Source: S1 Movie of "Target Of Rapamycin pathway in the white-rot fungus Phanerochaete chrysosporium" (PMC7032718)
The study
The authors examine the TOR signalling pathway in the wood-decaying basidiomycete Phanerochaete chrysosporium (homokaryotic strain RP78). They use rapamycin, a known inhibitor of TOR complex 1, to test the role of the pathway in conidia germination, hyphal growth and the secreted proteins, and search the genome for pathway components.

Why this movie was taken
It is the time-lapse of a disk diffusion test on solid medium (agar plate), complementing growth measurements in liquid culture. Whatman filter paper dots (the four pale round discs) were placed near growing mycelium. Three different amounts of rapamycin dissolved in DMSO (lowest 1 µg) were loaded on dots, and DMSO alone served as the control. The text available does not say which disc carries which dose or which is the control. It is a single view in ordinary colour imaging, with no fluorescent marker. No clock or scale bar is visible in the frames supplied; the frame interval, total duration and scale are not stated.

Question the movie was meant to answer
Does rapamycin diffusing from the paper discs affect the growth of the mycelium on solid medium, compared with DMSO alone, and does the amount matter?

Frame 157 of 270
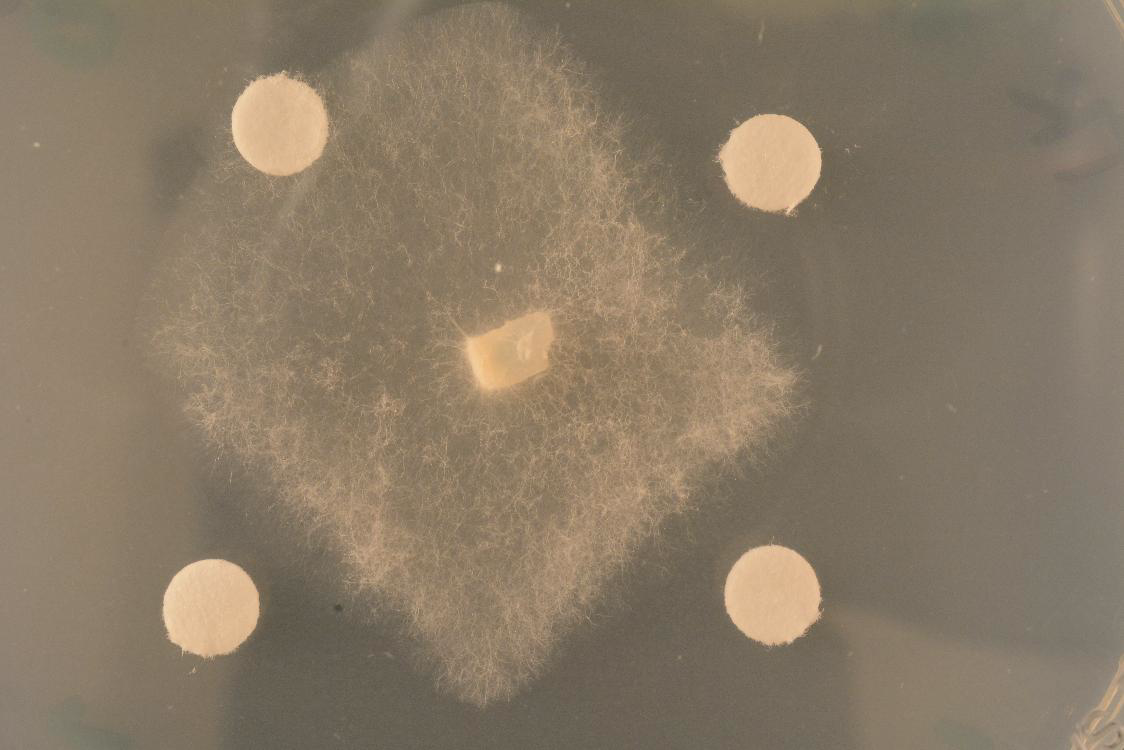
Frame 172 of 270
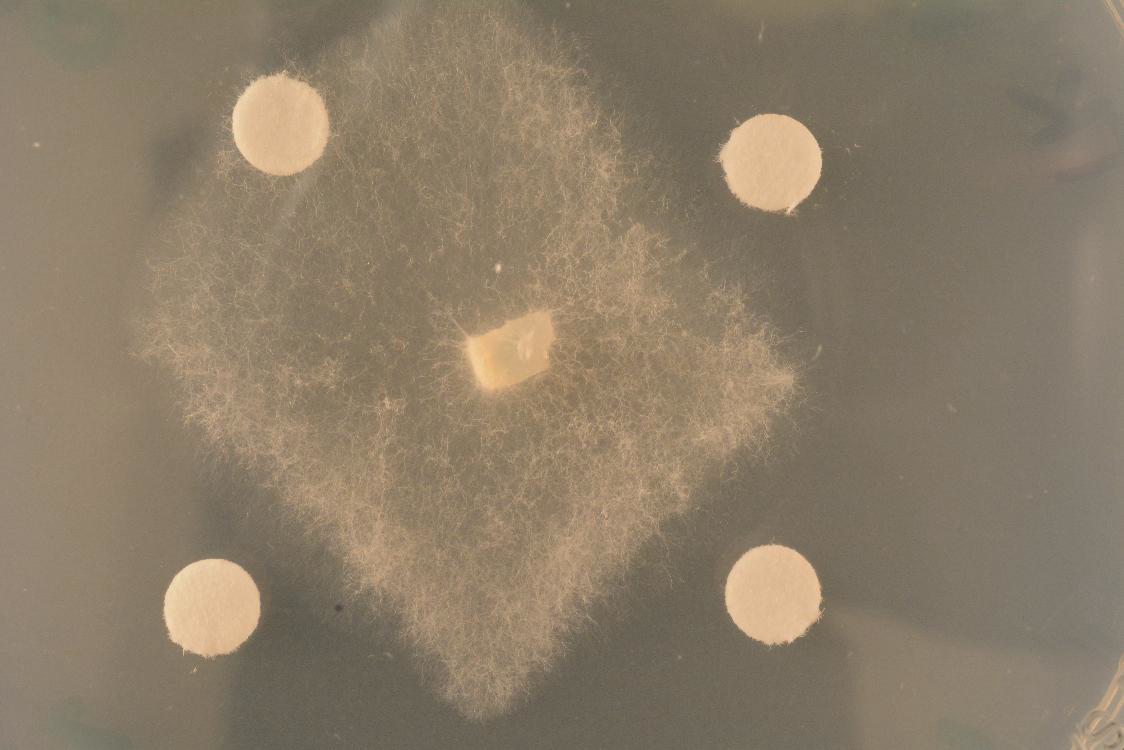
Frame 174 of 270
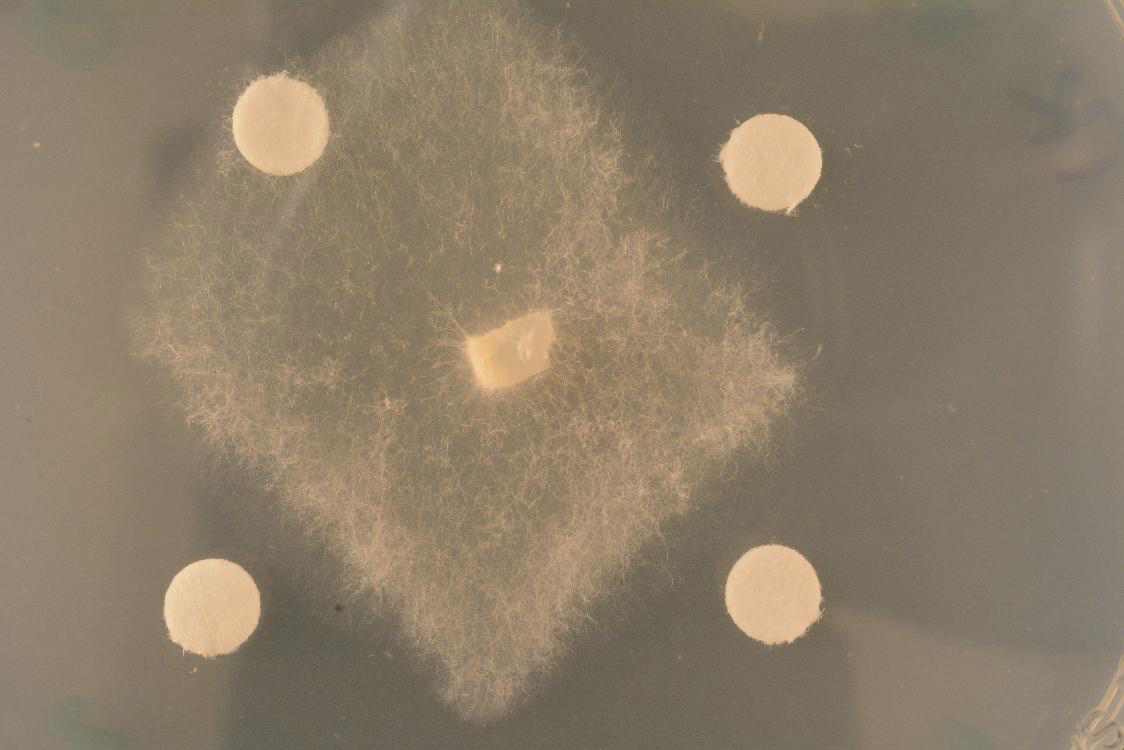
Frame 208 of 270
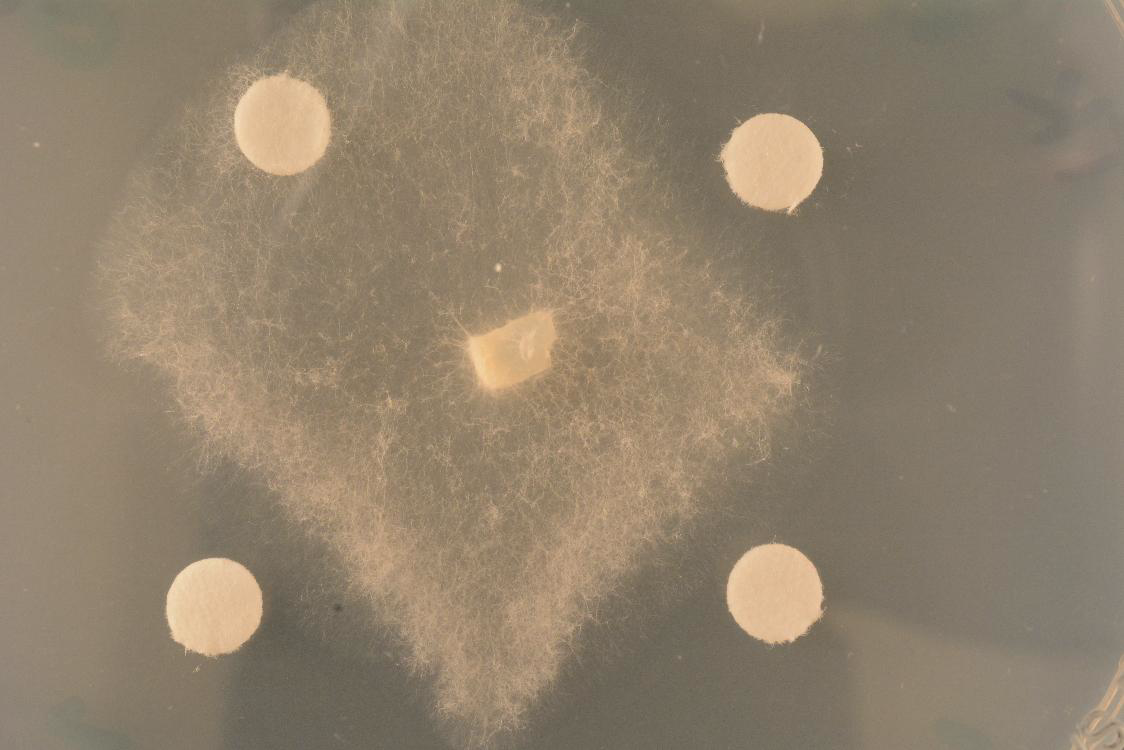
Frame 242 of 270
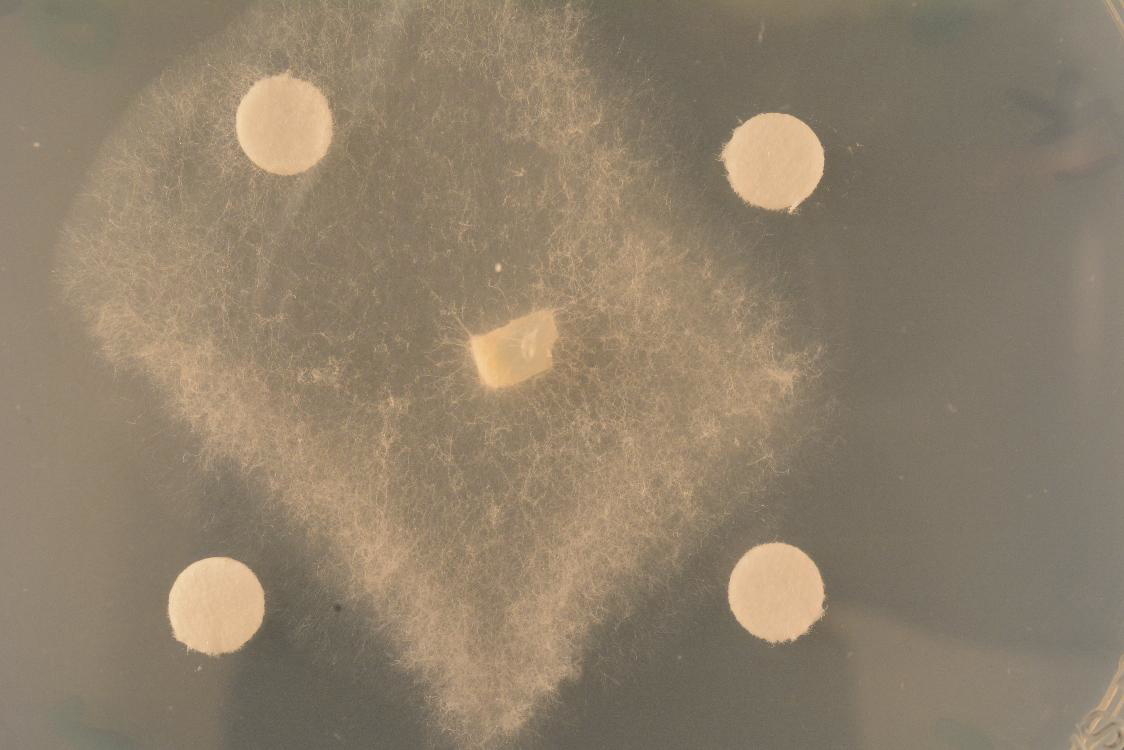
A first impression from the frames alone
A second, sparse front leaves the stalled edge and advances toward the drug source. Frames: the dense edges facing the lower discs nearly hold from about 122 to 157. A thin layer of separate, partly curved hyphae then extends beyond them at roughly half the free pace, reaching the lower-left paper by 242 and the lower-right by 270. Known: a fixed gradient from a disc should slow tips more as they approach it. Inference: the system changes with time, through drug dilution or breakdown, adaptation, or a switch to exploratory growth with little branching. The near-simultaneous start toward both lower discs favours a time-dependent cause over a few rare resistant hyphae. Extension partly recovers while density does not, so the two may differ in drug sensitivity.

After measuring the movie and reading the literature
Fungal front slows but crosses rapamycin zone
Facing all three rapamycin discs on one plate, the fungus's thin leading edge slows to very roughly 40% of its normal speed, with local pauses, but keeps creeping toward the paper, so the inhibited zone is not a complete stop.

Two tests came out against my first reading and are stated first. The front does not advance smoothly: 13 of 18 drug-facing sub-wedges contain a step of 4 px that takes at least 24 frames, against 0 of 6 facing DMSO. And the thin layer is not specially thin because of rapamycin: 60 frames after arrival, agar near the DMSO disc has as little texture (1.34-1.95) as agar near the 1 ug (1.20-2.07) and 5 ug (1.11-1.78) discs, and the 2 ug face has slightly more (1.80-2.38).

What remains is simpler. A Phanerochaete colony has a thin leading zone and a bright mat behind it; thin zones lead the mat at free margins too. Facing the discs that Fig 1B labels 1, 2 and 5 ug rapamycin, a sparse layer of hyphae extends beyond the mat at 3 of 3 discs, not only the lower two. It survives correction for the discs' 9-17 px drift.

The leading edge slows there. Between 106 and 86 px from the disc centre, 15 of 18 drug-facing sub-wedges are slower than the slowest of 6 DMSO-facing ones, two tie and one is faster. Median speeds are 0.37-0.49 px per frame, against 1.33 toward DMSO and 0.95 at the free lower margin.

The first reader's launch near frame 154 is not supported. The edge passes 94 px at frames 98, 134 and 153 (1, 5 and 2 ug), and long pauses outside the disc halo end at 72-105, 159-165 and 111-189 respectively, not together. Still, pausing and resuming is real locally. The closer stretch is crossed faster than the one before it in 8 of 18 sub-wedges, 5 of them at 2 ug, dropping to 4 of 17 at a stricter threshold. Drug loss or adaptation over time therefore stays open (about 27%); a slowed ordinary front is favoured (about 60%). Choosing between them needs drug measurements or replicate plates, which do not exist here.

The bright mat's edge nearly holds at 5 ug but creeps at 2 ug. Branching, TOR activity and drug level were not measured.

The paper reports inhibition at even 1 ug, and delayed growth at low dose in liquid. Slow growth inside a disc zone is known in Candida (PMC6018213), and rapamycin slows Fusarium colonies (PMC8435236). What is left as new is a time course from one plate: the zone slows the front rather than stopping it.

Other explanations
1. Drug dilution, breakdown or adaptation releases a held edge. For: 13 of 18 sub-wedges pause and the 2 ug face speeds up in 5 of 6 (3 of 6 at threshold 1.2). Against: the pauses end at different frames at the three discs and most sub-wedges do not speed up. The faces differ in dose and distance, so asynchrony does not exclude it. Test needed: drug in agar over time; cannot be run. About 27%.
2. Extension recovers while density does not, or a special low-branching exploratory programme. Its test came out against it: infill next to DMSO is as low as at 1 and 5 ug, and 2 ug is slightly higher. About 5%.
3. Rare resistant hyphae. Against: a broad fringe at 3 of 3 faces and no fast fan-shaped sector. Subculture not possible. About 5%.
4. Drift or imaging artefact. Against: survives registration, with 0 of 6 pauses at DMSO and a steady free bottom front. About 3%.

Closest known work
Nearest opened besides the source: PMC6018213 (passages), slow growth of a Candida subpopulation inside a disc inhibition zone. Same: sparse slow growth within the zone. Differs: yeast, mainly fluconazole, endpoint photographs.
PMC7032718 (source, passages): same plate; reports inhibition only.
PMC8435236 (passages): Fusarium oxysporum, dose-dependent slowing of colonies on uniform rapamycin plates. Same: partial inhibition of extension. Differs: no gradient.
PMC10100786 (passages): rapamycin strongly inhibits Sclerotinia growth; no comparable front seen.
PMC6273927 (passages): an unrelated inhibitor on a basidiomycete, slower growth and less branching.
PMC13689009, PMC10045952: search results only. PMC3294450 (rapamycin and Mucor): could not be opened.
Left as new: only the measured time course of a slowed hyphal front crossing a rapamycin disc zone in this fungus, on one plate.

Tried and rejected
Withdrawn from my first draft: 'the front never stops' and 'infill is selectively held back by rapamycin'. The earlier infill comparison used free margins only, and even there the 2 ug face, for earlier arrivals, was as textured as free growth (3.46 against 2.39-2.96). Raw-texture ratio thresholds saturated. Fixed-baseline covariance left a drift and dust floor, so only its strong-texture edge is used. The noise-scaled threshold lost the front at LR and free bottom. A bootstrap returned no output, so no confidence intervals. At threshold 2.0 the DMSO side is not tracked reliably, so its pause counts are unusable. Single tips could not be tracked.

